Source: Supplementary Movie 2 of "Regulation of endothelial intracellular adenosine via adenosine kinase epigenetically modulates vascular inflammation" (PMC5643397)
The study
The authors ask what adenosine inside endothelial cells, and adenosine kinase (ADK), the enzyme that converts adenosine to AMP, do in vascular inflammation. They use cultured endothelial cells and mice lacking ADK only in endothelial cells (floxed Adk with Cdh5-Cre, called ADK VEC-KO).

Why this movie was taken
It is one of four movies comparing control and ADK VEC-KO mice, each without or with injected TNF-α. This one is an ADK VEC-KO mouse without TNF-α. In the anaesthetised male mouse (8–12 weeks) the cremaster muscle was exteriorized, spread over a cover glass and superfused with warmed (35 °C) buffered saline. Postcapillary venules were filmed on an upright microscope with a 40× saline immersion objective. Single greyscale panel; no fluorescent marker is described for these movies. No clock or scale bar is visible in the two frames checked, and the frame interval is not stated.

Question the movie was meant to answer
How do leukocytes interact with the venule wall in a mouse without endothelial ADK and without TNF-α, in terms of rolling number, rolling speed and adhesion?

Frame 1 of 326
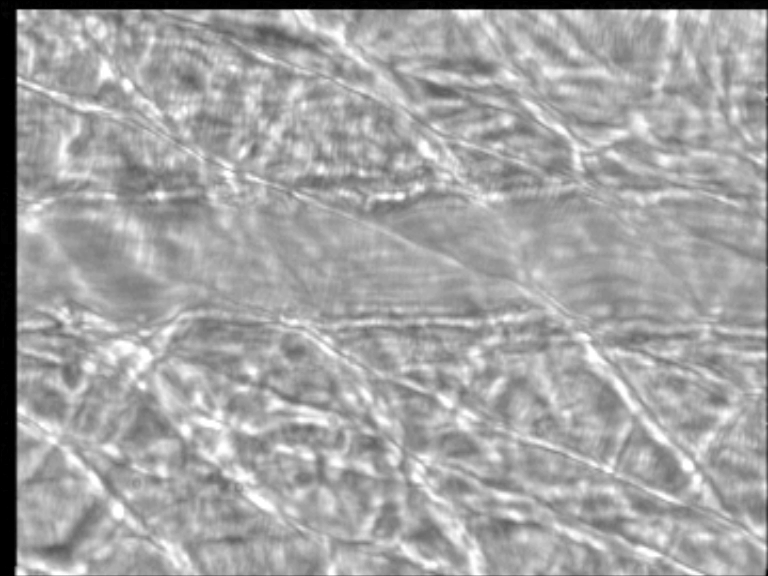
A postcapillary venule drains blood through the cremaster, and its endothelium is where leukocytes normally leave flow. The vessel crosses the field as a smooth lumen between two bright wall lines, and its lower wall bends outward on one side, probably where a tributary joins. Oblique fibres, probably connective tissue, cross over and around it. Contrast is unlabelled, so cell types cannot be identified directly.

Red cells fill the stream; the fine streaks along the vessel axis fit fast-moving blood smeared within one exposure, so the venule is probably perfused. In venules generally, endothelial P- and E-selectin catch leukocytes and make them roll, and chemokine-activated integrins then bind ICAM-1 and VCAM-1 to arrest them. In mouse cremaster, surgical exposure alone brings stored P-selectin to the surface within minutes and induces rolling [PMC4396399], so rolling is expected even without TNF-α.

Here the endothelium lacks ADK, so it should convert less adenosine to AMP and retain more of it; endothelial cells isolated from such mice do hold more [PMC5582416]. The movie tests how leukocytes roll and adhere in that state without added cytokine; any effect of the deletion needs the matching control.

At this moment hazy bright bodies lie against the lower wall beside the bend, and a faint ring sits under the upper wall. They could be leukocytes on the endothelium or structures of the wall, and a single frame cannot separate rolling from arrested cells or give speed.

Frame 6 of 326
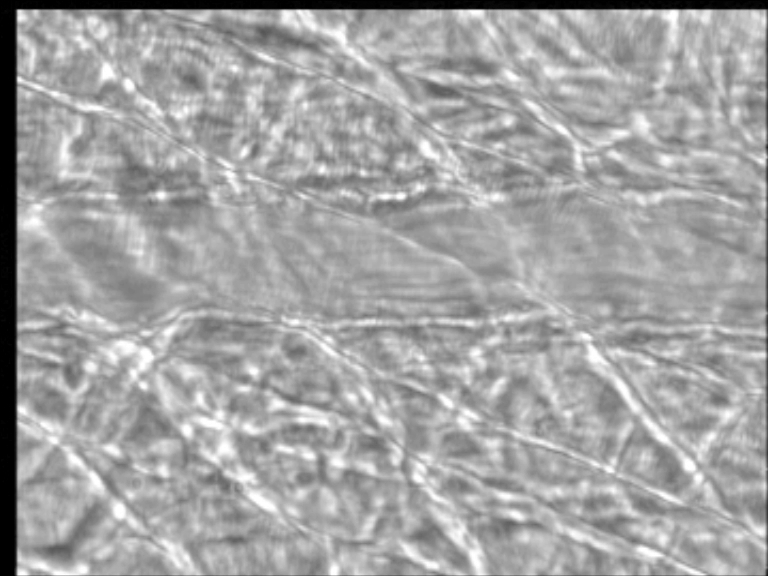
The endothelium already holds at least one slow body at its surface while blood streams past. Under the upper wall a faint ring, probably a leukocyte, advances about 0.08 lumen widths in five frames relative to the wall, against axial streaks that change completely from one frame to the next. That gap in pace fits red cells carried freely in the stream and a cell held back at the surface by selectin bonds that form at its front and break at its rear.

The bright bodies against the lower wall beside the bend barely move over the same frames, if at all, and blend with the wall line. They could be slower leukocytes, cells held by integrins, or part of the wall itself.

Surgically mobilised P-selectin is the likely source of this early capture, though nothing here reports selectin. The stretch is too short to give a rolling rate, and it says nothing yet about whether losing ADK changes rolling.

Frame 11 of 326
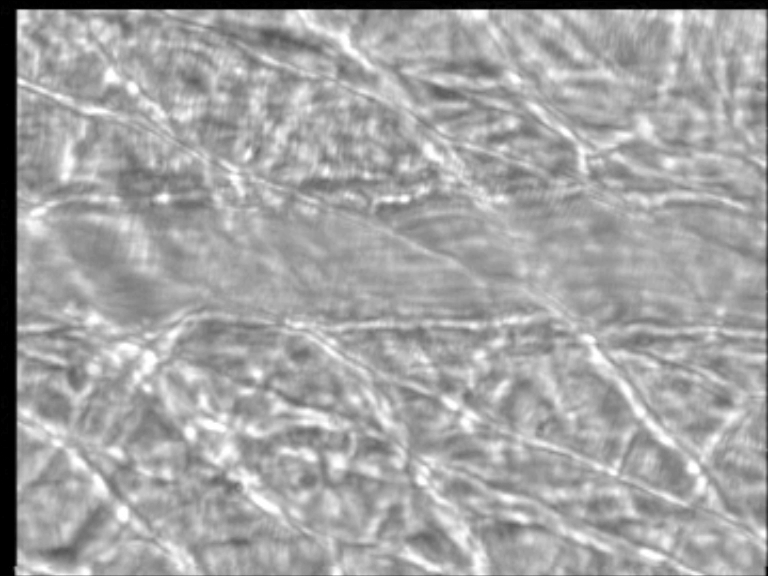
The endothelium keeps its upper-wall cell rolling: the faint ring advances another 0.1 lumen widths or so while blood beside it stays streaked. A near-constant slow pace over ten frames is what many short-lived selectin bonds would give; a cell held by integrins would stay put.

Beside the bend, the more downstream of the bodies on the lower wall also creeps forward, by roughly 0.05 lumen widths, so it is more probably a slow leukocyte than a fixed part of the wall. The body just upstream of it scarcely moves.

The wall and the crossing fibres jerk together late in this stretch and then start back, probably with a breath, so only movement relative to the wall counts as rolling.

The broad dark area in the lumen beside the bend remains in place while blood streaks change elsewhere. It is much larger than a single leukocyte and is more likely overlying tissue or out-of-focus vessel wall than an adherent cell.

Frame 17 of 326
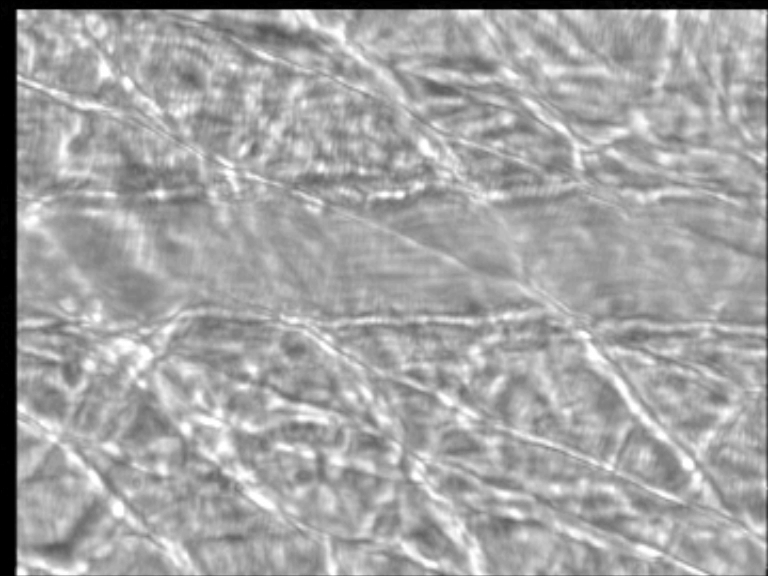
The endothelium now carries slow leukocytes on both walls. The bright spots beside the lower-wall bend separate into two rounded bodies: the downstream one moves about 0.08 lumen widths along the wall in six frames and the one behind it roughly half as far. The upper-wall body covers about 0.1 lumen widths in the same time. All move in one direction, which is therefore the direction of flow, and all lag far behind the streaked blood.

The two cells by the bend probably roll on selectins too, with more bonds sharing the load or slower flow beside the bend accounting for their lower pace. Their travel, relative to the wall, argues against endothelial nuclei or perivascular cells.

The lumen keeps its width, and the wall and surrounding muscle settle back together after the last jerk, so this is cell movement and not a change in vessel calibre. Whether ADK loss alters it cannot be told from this vessel alone.

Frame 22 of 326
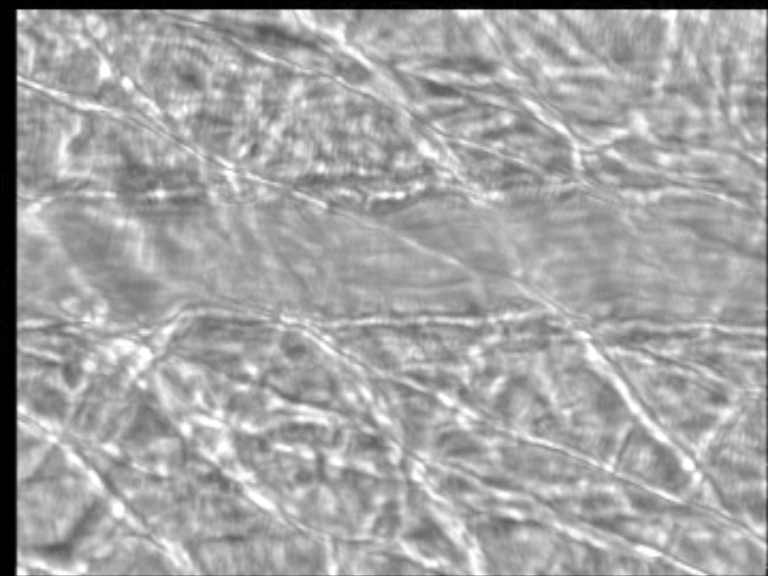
The ADK-deficient endothelium is slowing three leukocytes at once, two beside the lower-wall bend and one on the upper wall, while blood keeps streaming through an open venule. All three creep only about 0.02 to 0.04 lumen widths in five frames, so each is near a pause, yet over a longer stretch each has clearly advanced. That stop-and-go creeping fits rolling in which several selectin bonds are briefly loaded together; firm integrin-mediated arrest would hold a cell in place.

The two bodies at the bend now look like separate rounded cells, with the leading one pulling slowly away from the one behind. Flow may be disturbed at this bend, so a slow pace there need not mean the endothelium is activated. The upper-wall cell lies under a crossing fibre and is easily lost against it, which is a reason not to read a faint outline as absence.

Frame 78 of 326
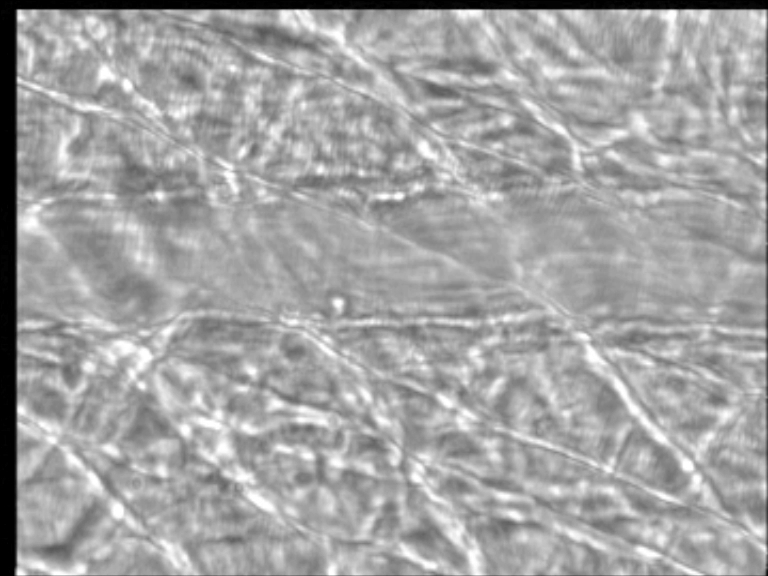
The ADK-deficient endothelium lets its leading leukocyte roll faster while two others stay slow. The leading cell at the bend crept until about frame 26, then crossed the bend in a burst, covering about half a lumen width in ten frames. It continued along the lower wall and now lies almost two lumen widths downstream of where it was at frame 22. Its last two-thirds of a lumen width took about 18 frames. Such uneven, wall-hugging travel beside streaked blood fits selectin bonds forming at the cell's front and breaking at its rear. Its changing brightness probably reflects focus or rotation, not activation.

The second cell moves on only about half a lumen width, slowest until roughly frame 65, and is still passing the bend as a pale body. The upper-wall cell advances about 0.4 lumen widths along its wall and is hard to see where tissue protrudes over it.

Rolling is therefore possible without endothelial ADK or TNF-α, probably on surgically mobilised P-selectin. No cell has arrested.

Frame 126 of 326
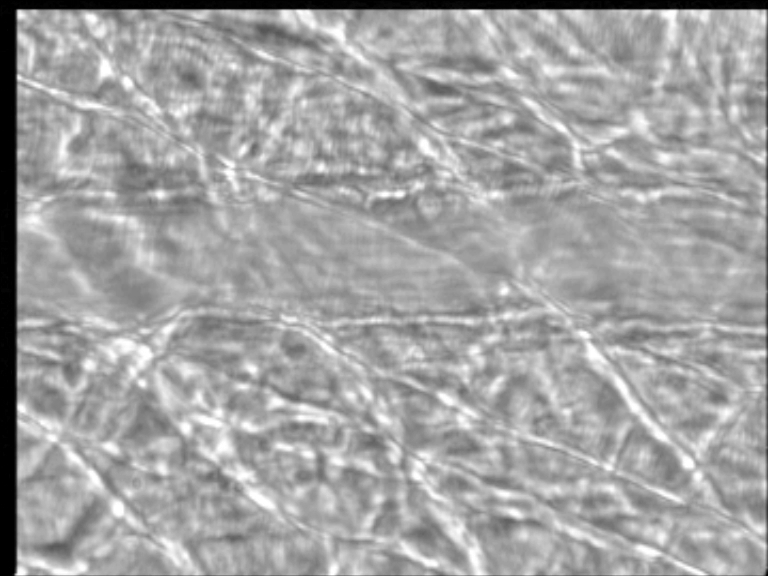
The ADK-deficient endothelium now supports three clear rollers, and a fourth is probably arriving. The leading lower-wall leukocyte has advanced about 1.3 lumen widths in 48 frames. It slowed around frames 105 to 110, then sped up several-fold by the end as it shifted slightly away from the wall line. That stop-and-go pattern fits selectin bonds that briefly hold and then fail under flow. The shift could mean loosening contact, but also a path over the vessel's curved surface, since the cell still lags far behind the streaked blood.

The second lower-wall cell has left the bend and covered about 0.8 lumen widths, faster than it moved upstream of the bend. The upper-wall cell has advanced about 0.5 lumen widths; clear of the overlying tissue, it shows as a ring-like body, creeping slowest from about frame 106.

Around frame 93 another ring-like body enters at the upstream end, between the two wall lines, so it is probably on the near or far surface of the vessel. It is lost near frame 116, and a pale body, probably the same cell, appears a little farther downstream.

Rolling thus persists without endothelial ADK; whether it is reduced needs the control.

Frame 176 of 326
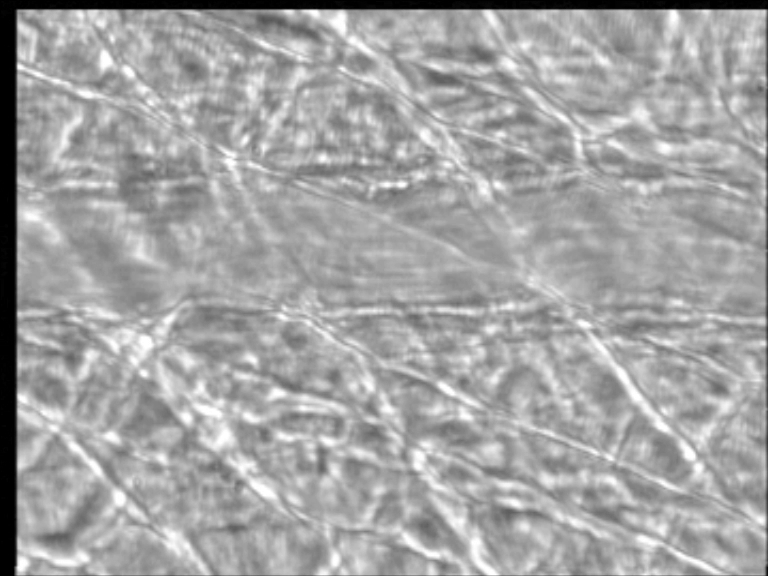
The ADK-deficient endothelium carries four leukocytes at once, and none has let go. The leading lower-wall cell passes the large crossing fibre, nearly stops at about frames 150 to 162, then jumps roughly half a lumen width in six frames before slowing again. A pause followed by a skip is what the loss of a few load-bearing selectin bonds and recapture just downstream would produce.

The second lower-wall cell advances about 0.65 lumen widths and slows to half its earlier pace by frames 165 to 176, where it appears pale and granular beside a smaller crossing fibre. It still moves, so this is a rolling pause; its path from the bend is unbroken. The upper-wall cell covers about 0.5 lumen widths and is harder to see as it passes under the large fibre. The mid-lumen cell, brightest around frames 138 to 160, covers about 0.6.

The whole tissue begins to drift slowly across the vessel axis and its focus changes a little, so fading of a cell here need not mean release. No cells accumulate, as might be expected without TNF-α.

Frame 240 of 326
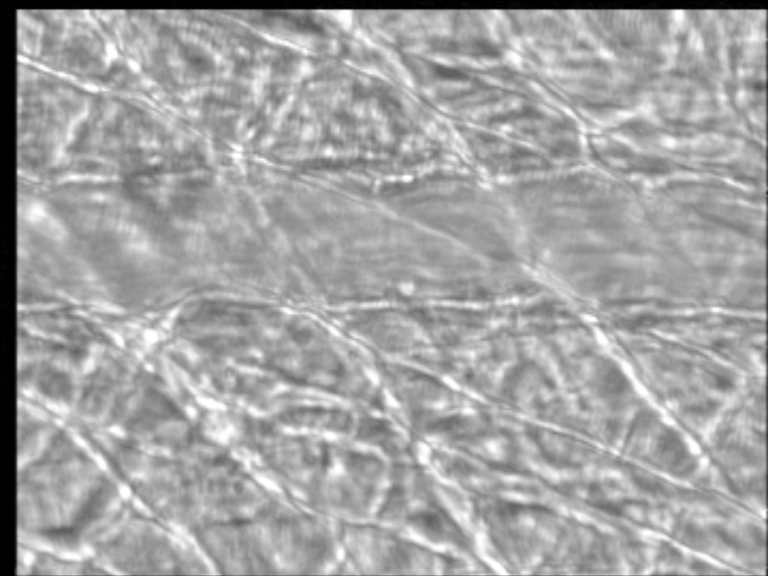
The endothelium passes its fastest roller out of view and keeps three slower ones moving. The leading lower-wall leukocyte rolls on to the downstream end of the field and leaves at about frame 198, so it was lost by travel along the wall and not by arrest.

The second lower-wall cell, the one that slowed at frames 165 to 176, moves about 0.75 lumen widths in these 64 frames. It slows at about frames 219 to 227, then roughly doubles its pace to frame 240. The earlier hold was therefore a rolling pause, not lasting integrin-mediated adhesion. Its shift from pale and granular to small and bright is probably focus or rotation. The upper-wall cell covers about 0.9 lumen widths and the mid-lumen cell about 0.6, though the latter is faint in the middle of the stretch.

These three cells average about 0.010 to 0.014 lumen widths per frame, less than half the first roller's pace, so rolling speed varies within one unstimulated venule. No firmly adherent cell has accumulated.

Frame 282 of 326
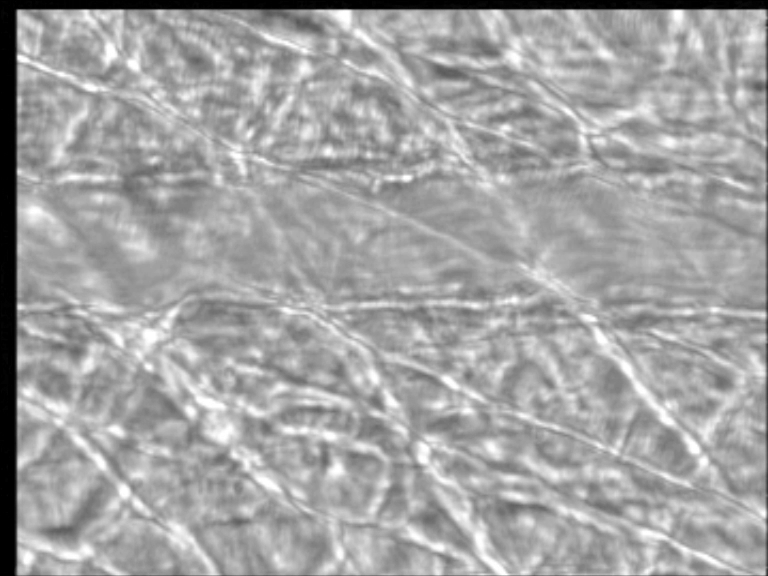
The endothelium slows its lower-wall roller almost to a halt and then lets it roll on. Relative to the wall, the leukocyte advances about 0.17 lumen widths from frame 240 to 261, then only about 0.06 through frame 274 while blood beside it stays streaked. More selectin bonds sharing the load, or brief integrin engagement at low affinity, could both slow a cell this way.

From about frame 274 the cell pales but does not leave: by frame 282 it has moved about 0.14 lumen widths farther along the wall, roughly three times its stalled pace. Rotation or a change of depth as the bonds give way probably lowers its contrast.

The other two leukocytes roll faster than before, the upper-wall cell by about 0.75 lumen widths and the mid-lumen cell by nearly 0.8 in 42 frames, so the stall is local to one cell and not a slowing of the whole stream. Stalling without lasting arrest again supports transient capture in this ADK-deficient, unstimulated venule.

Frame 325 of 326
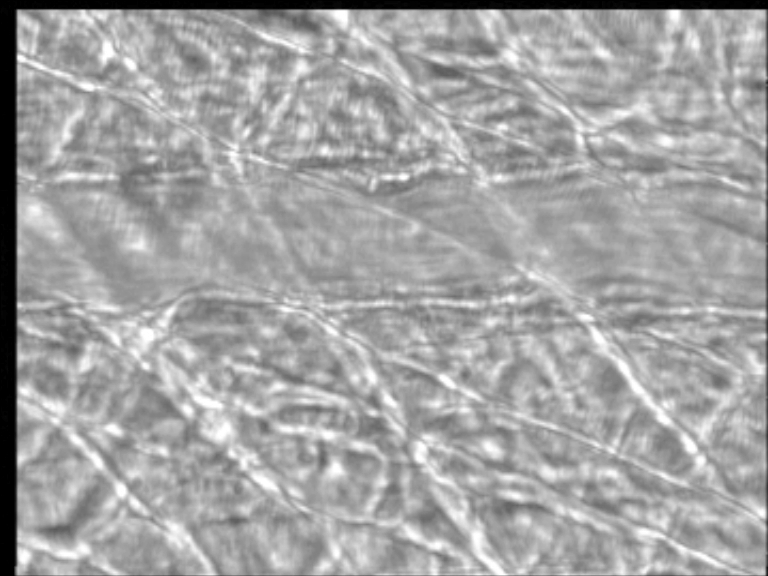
The ADK-deficient endothelium ends the recording with the venule open and perfused and two leukocytes still rolling. The lower-wall cell kept moving after its stall, about 0.5 lumen widths in 43 frames, is bright again around frames 300 to 312, and has almost paused just before the large crossing fibre by the end. The mid-lumen cell advances about 0.45 lumen widths. The upper-wall cell reaches the downstream end of the field at about frame 320 and passes out of view still rolling.

The last pause lasts only about ten frames, like earlier ones that ended in renewed rolling, so it is not evidence of arrest.

Overall, this movie shows four leukocytes rolling slowly and unevenly, each paced by its own pauses, with no lasting arrest or accumulation. Probably selectins remain available, while integrin activation or ligand density is too low for stable adhesion. That would fit an unstimulated venule; any effect of ADK loss still needs the matched control, and the TNF-α movies would test the inflamed response.

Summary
A postcapillary venule lets leukocytes leave fast blood when endothelial selectins form brief bonds with them; activated integrins can then arrest them. Here the ADK-deficient endothelium, without TNF-α, kept a few leukocytes rolling for the whole recording while red cells streamed past and the lumen kept its calibre. Three were on the wall from the first frames: two beside the lower-wall bend and one under the upper wall. The leading lower-wall cell crossed the bend around frames 26–36, slowed at 105–110, nearly stopped at 150–162, skipped ahead and left the field at about 198. The second followed more slowly, pausing at 165–176, 261–274 and again at the end. The upper-wall cell left at about 320. A fourth, seen between the wall lines and so probably on the near or far surface, entered around 93 and was still rolling at 325. No cell arrested or accumulated. The cells are unlabelled, so their identity and the bonds holding them are inferred.

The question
The movie answers this for one venule. Number: four rollers, all moving the same way; very fast or out-of-focus ones could be missed. Speed: the first averaged about 0.028 lumen widths per frame and the other three 0.011–0.013. Adhesion: none; every pause ended in renewed rolling except the last, cut off by the end of the recording. Every sixth frame is a repeat, as when 25-per-second video is stored at 30 per second; if so, and if played in real time, the recording lasts about 11 s. Taking a 30 µm lumen, the mean in a comparable study, the paces would be roughly 25 and 10–12 µm/s; that study's wild-type leukocytes averaged 33 µm/s on trauma-induced P-selectin [PMC3102115]. The unstimulated control movie shows about eight rollers, also none arrested, and the wild-type TNF-α movie more and mostly slower ones. With one venule per condition, a difference due to ADK is not established.

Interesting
First, both lower-wall cells crept just upstream of the bend and sped up as they passed it, the first about fourfold, the second about twofold. Slower or disturbed flow, or locally richer P-selectin, could explain this. Confidence is moderate in the pattern, low in the cause, given two cells. Mapping many venules with flow tracers and P-selectin antibody would test it.

Second, the tissue jerks briefly about every 21 frames, probably with breathing. At 30 frames per second that is about 85 per minute, plausible for an anaesthetised mouse and in line with real-time playback. An 11 s recording cannot meet the 30 s standstill used elsewhere to define adhesion [PMC7700516]. Confidence in the rhythm is high, in its cause and timing moderate. Respiratory recording and frame timestamps would settle it.

Third, one cell rolled more than twice as fast as the other three. Different leukocyte types or bond numbers could explain this. Appearance is a poor guide, because the same lower-wall cell looked pale and granular, then small and bright, as it moved. Confidence in the speed difference is high, in its cause low. Ly6G and Ly6C labelling, plus P-selectin blockade, would distinguish them.

